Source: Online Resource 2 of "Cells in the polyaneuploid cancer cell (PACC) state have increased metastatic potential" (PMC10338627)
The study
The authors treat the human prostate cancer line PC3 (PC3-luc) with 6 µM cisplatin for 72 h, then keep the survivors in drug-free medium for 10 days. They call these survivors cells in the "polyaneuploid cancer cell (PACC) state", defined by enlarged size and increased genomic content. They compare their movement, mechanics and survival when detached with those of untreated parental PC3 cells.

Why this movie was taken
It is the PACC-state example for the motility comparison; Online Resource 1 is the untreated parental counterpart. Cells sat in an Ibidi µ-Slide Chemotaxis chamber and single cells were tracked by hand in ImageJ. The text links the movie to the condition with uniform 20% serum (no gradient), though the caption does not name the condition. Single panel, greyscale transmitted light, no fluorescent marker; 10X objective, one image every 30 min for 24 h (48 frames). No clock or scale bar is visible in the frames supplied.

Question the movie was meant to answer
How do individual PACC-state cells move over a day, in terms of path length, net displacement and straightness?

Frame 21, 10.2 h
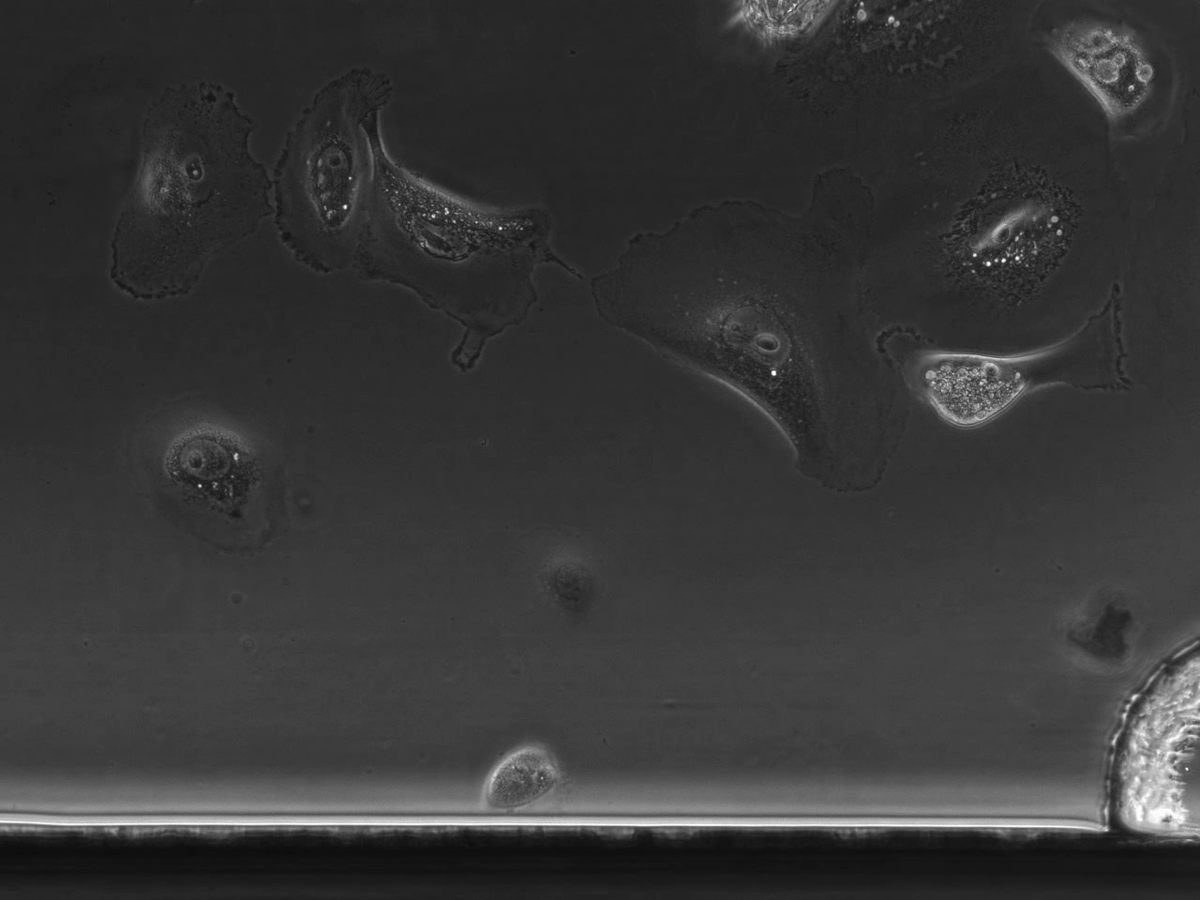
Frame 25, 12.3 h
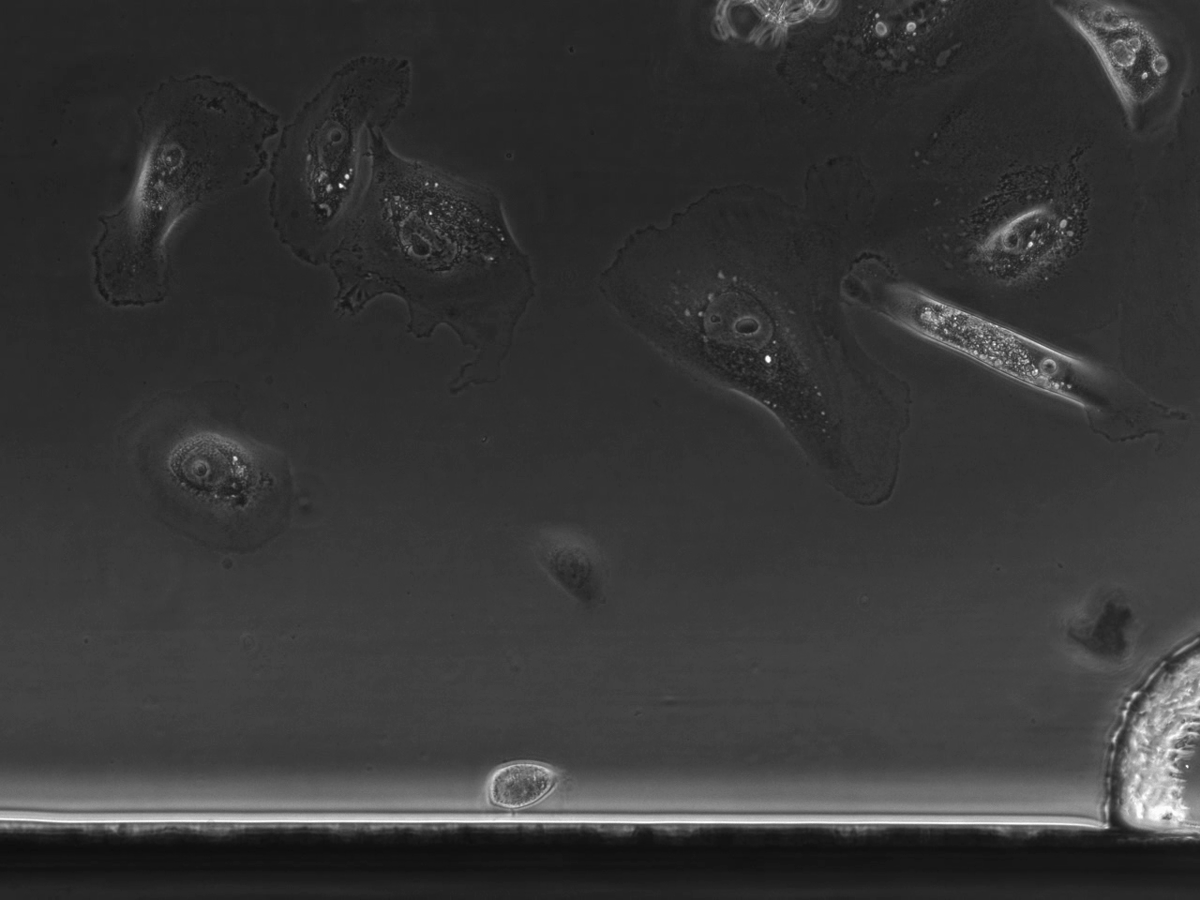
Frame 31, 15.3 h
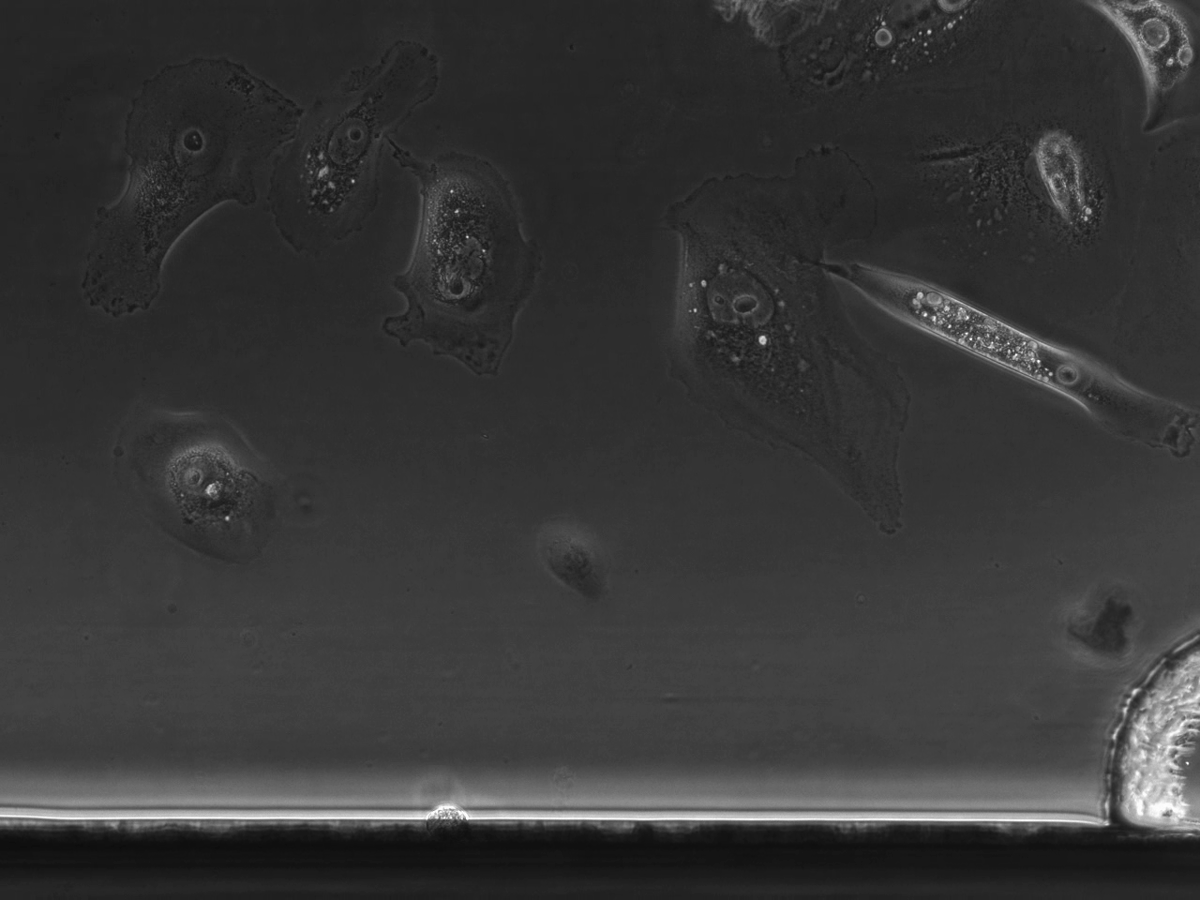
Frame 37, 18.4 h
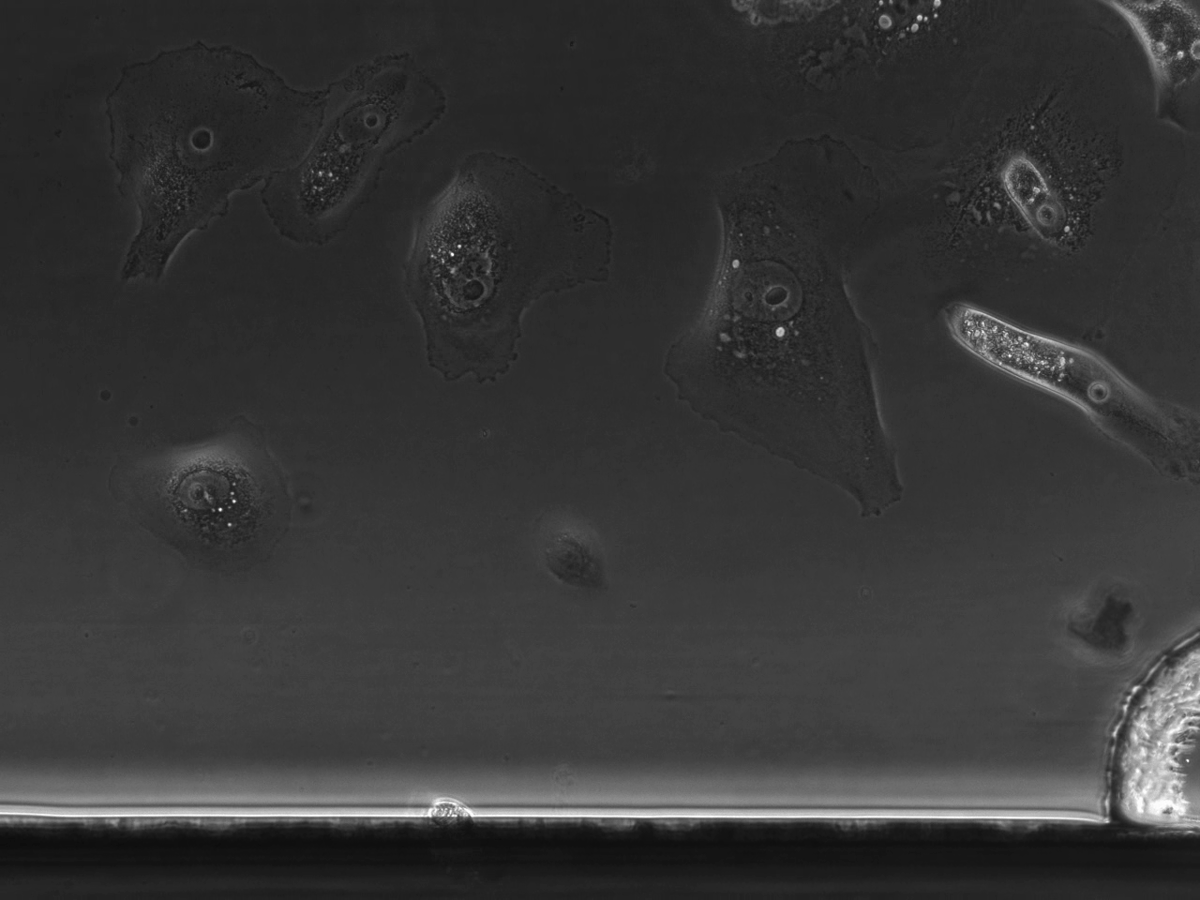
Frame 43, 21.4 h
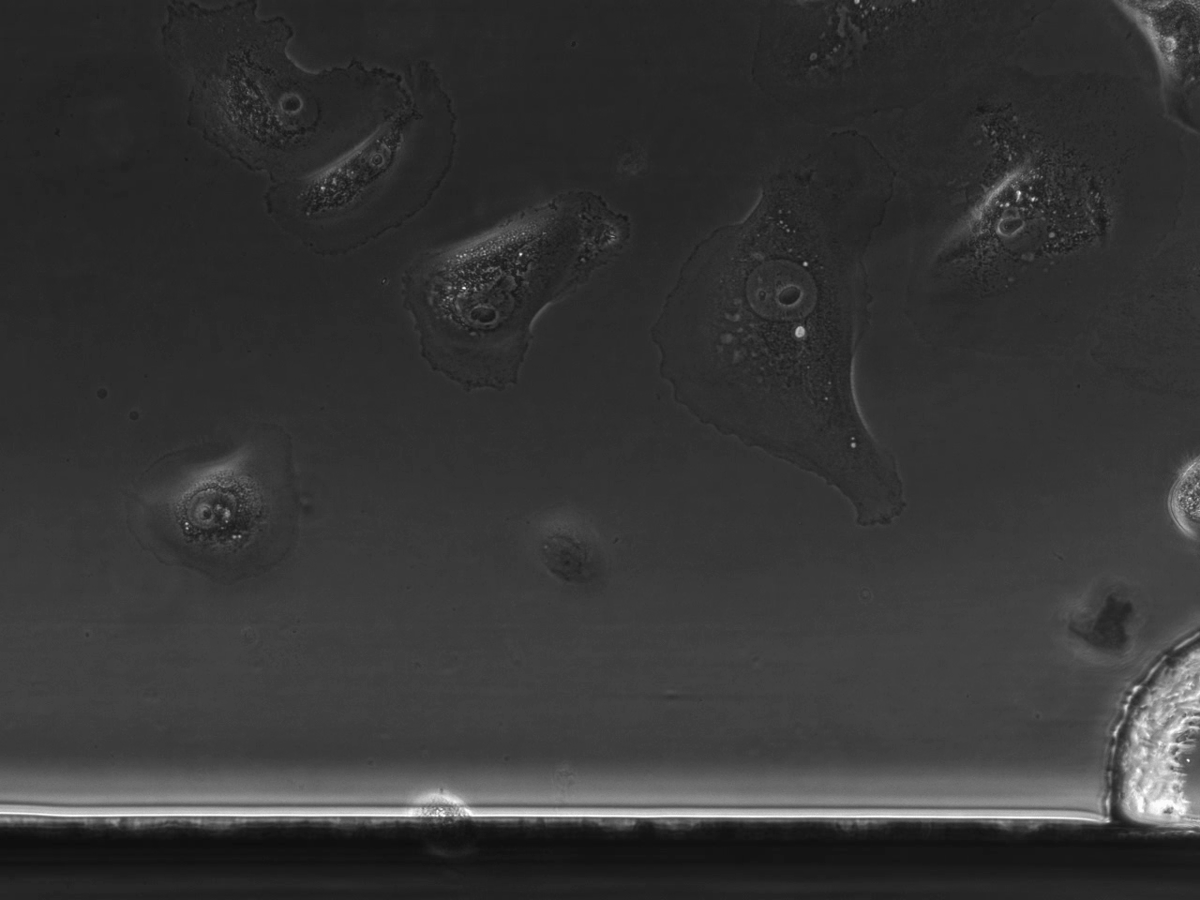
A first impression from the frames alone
The nucleus travels ahead of the packed granules, on the leading side of the cell. Seen: from about 12.3 h the bar-shaped cell's nucleolus ring sits at the end that wins, with bright granules packed behind it. This order holds through release and rounding (18.4 to 19.4 h). In the corner cell (about 13.3 to 19.4 h) the ring also lies apart from the thick, contracting rear. Established knowledge: in many cells crawling on flat surfaces, the nucleus lies toward the rear with the centrosome, Golgi and much endolysosomal traffic ahead of it. Inference: a large nucleus may be squeezed or pulled forward by rear actomyosin, or the centrosome may sit behind it. If this is commoner than in parental cells, genome enlargement would change the mechanics of the migration step.

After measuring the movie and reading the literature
Nucleus leads granules in two giant cells
In 2 of 7 tracked drug-surviving giant prostate cancer cells the nucleus stayed on the advancing side with the packed granules behind it, even as the cells changed direction; a third leaned the same way and four showed no reliable order.

A migrating cell has an internal front-to-back order. On flat surfaces, slow adherent cells usually carry the nucleus toward the rear, with Golgi and centrosome ahead (established; restated). The first reader saw the nucleus ahead of packed granules in one giant cisplatin survivor.

The decisive tests could not be run. Parental cells in the control movie are clumped and nearly granule-free, so nothing here shows that giant cells differ from their parents. No centrosome, Golgi or contraction marker exists, so the mechanism is untested.

The observation itself holds for that cell. After drift correction, the line from granules to nucleus points along travel in 41 of 41 frames, mean cosine 0.90 against a shifted-data maximum of 0.64. It starts earlier than described, and the nucleus moves to the new front as a new lamella extends near frames 20-23. The axis ranges over 170 degrees with the path. The ring looks like a nucleolus, judged by nuclear outlines.

It is not general. It is clear in 2 of 7 cells: this one and C (0.74, null maximum 0.53). E is borderline: above its null for centred travel, not for past travel. B, D, F and G have no reliable bias; F even turns negative against later travel. C itself does not exceed its null for future travel (0.58 vs 0.58). The three cells that lean forward have the largest net travel, but G covers a similar total path to C with no bias. The comparisons named by the first reader are weak: neighbour B scarcely moves, and the corner cell holds several rings and vacuoles. Nuclei were placed by hand, and a first granule detector gave the bar cell a negative value because it discarded the packed granules.

One of three other movies supports it, by eye, in one cell: a 20 um channel crossing with a presumed nucleus in front. The 10 um movie's channel cells cannot be read, and its one inspected open-area cell barely travels.

The likeliest reading, inferred, is that granules collect in the thick contracting rear and leave the nucleus at the lamella border. In C order follows past travel better than future travel; in A there is no lag. A centrosome behind the nucleus remains a serious rival.

The authors do not report organelle order in the text or in Figs 1, 2, 4 and 5; Figs 3 and 6 were not opened. Nucleus-forward order is known on fibre-like tracks, with the Golgi behind, and in leukocytes and Dictyostelium. What remains new is small: two giant cells with granules behind, one broad and on an open surface.

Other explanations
1. Centrosome behind the nucleus gathers granules there (about 25%, untested). For: rear Golgi is known on line-like tracks, and A as a bar and the channel cell are line-like. Against: broad cell C shows it too; paclitaxel-induced giant cells were reported with multiple organising centres and apparent loss of polarity.
2. Enlarged genome or nucleus causes it (about 10%, untested). Against: 4 of 7 equally treated cells lack it; no parental comparison.
3. Fixed asymmetry plus persistent travel (about 15% as the whole account). For: E is near its shift null; C fails the null for future travel; only 2 clear cells. Against: A and C keep the order through turns (vector range 170 and 210 deg, the latter including jitter).
4. Measurement artefact (unlikely for A, where the order is plain by eye). For: hand-placed, unblinded nuclei, and results depend on the granule detector: the first one gave A -0.15, but it discarded the visibly packed granules. Against: order visible in raw frames, stable at a second threshold (A 0.88, C 0.78), drift removed.

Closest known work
Nearest opened: PMC7500656 (passages). It states that Golgi is often ahead of the nucleus in classical 2D culture but posterior on narrow fibre-like tracks (citing Pouthas 2008 and Doyle 2009, not opened). Same: nucleus-forward order in elongated migration. Differs: Golgi rather than granules, not giant cells. Left as new: the same order for bright granules in 2 of 7 therapy-induced giant cells, one of them broad and on an open surface.
PMC9179490 (passages): Dictyostelium, and by review fast leukocytes, carry the nucleus ahead of the centrosome; slow mesenchymal cells usually the reverse. Differs: cell type, speed.
PMC6085392 (passages): MDA-MB-231 giant cells slow and persistent, apparent loss of polarity, multiple MTOCs. Differs: no nucleus-to-granule order in the passages read.
PMC12307229 (abstract only): forward nucleus in leukocytes. PMC7463699 (abstract only): nucleus at the rear in fibroblasts.

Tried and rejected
First granule detector (top-hat with size filter): removed the merged granule pack and failed the bar cell, where the order is visible; its values are reported above. Automatic nucleolus tracking lost A and C; hand points used. Cell-outline centroid as a lamella measure used the rejected detector and is not relied on. Parental quantification not attempted: no isolated, granule-bearing travelling cells. Searches for granule- or lipid-droplet-rear migration found no match.

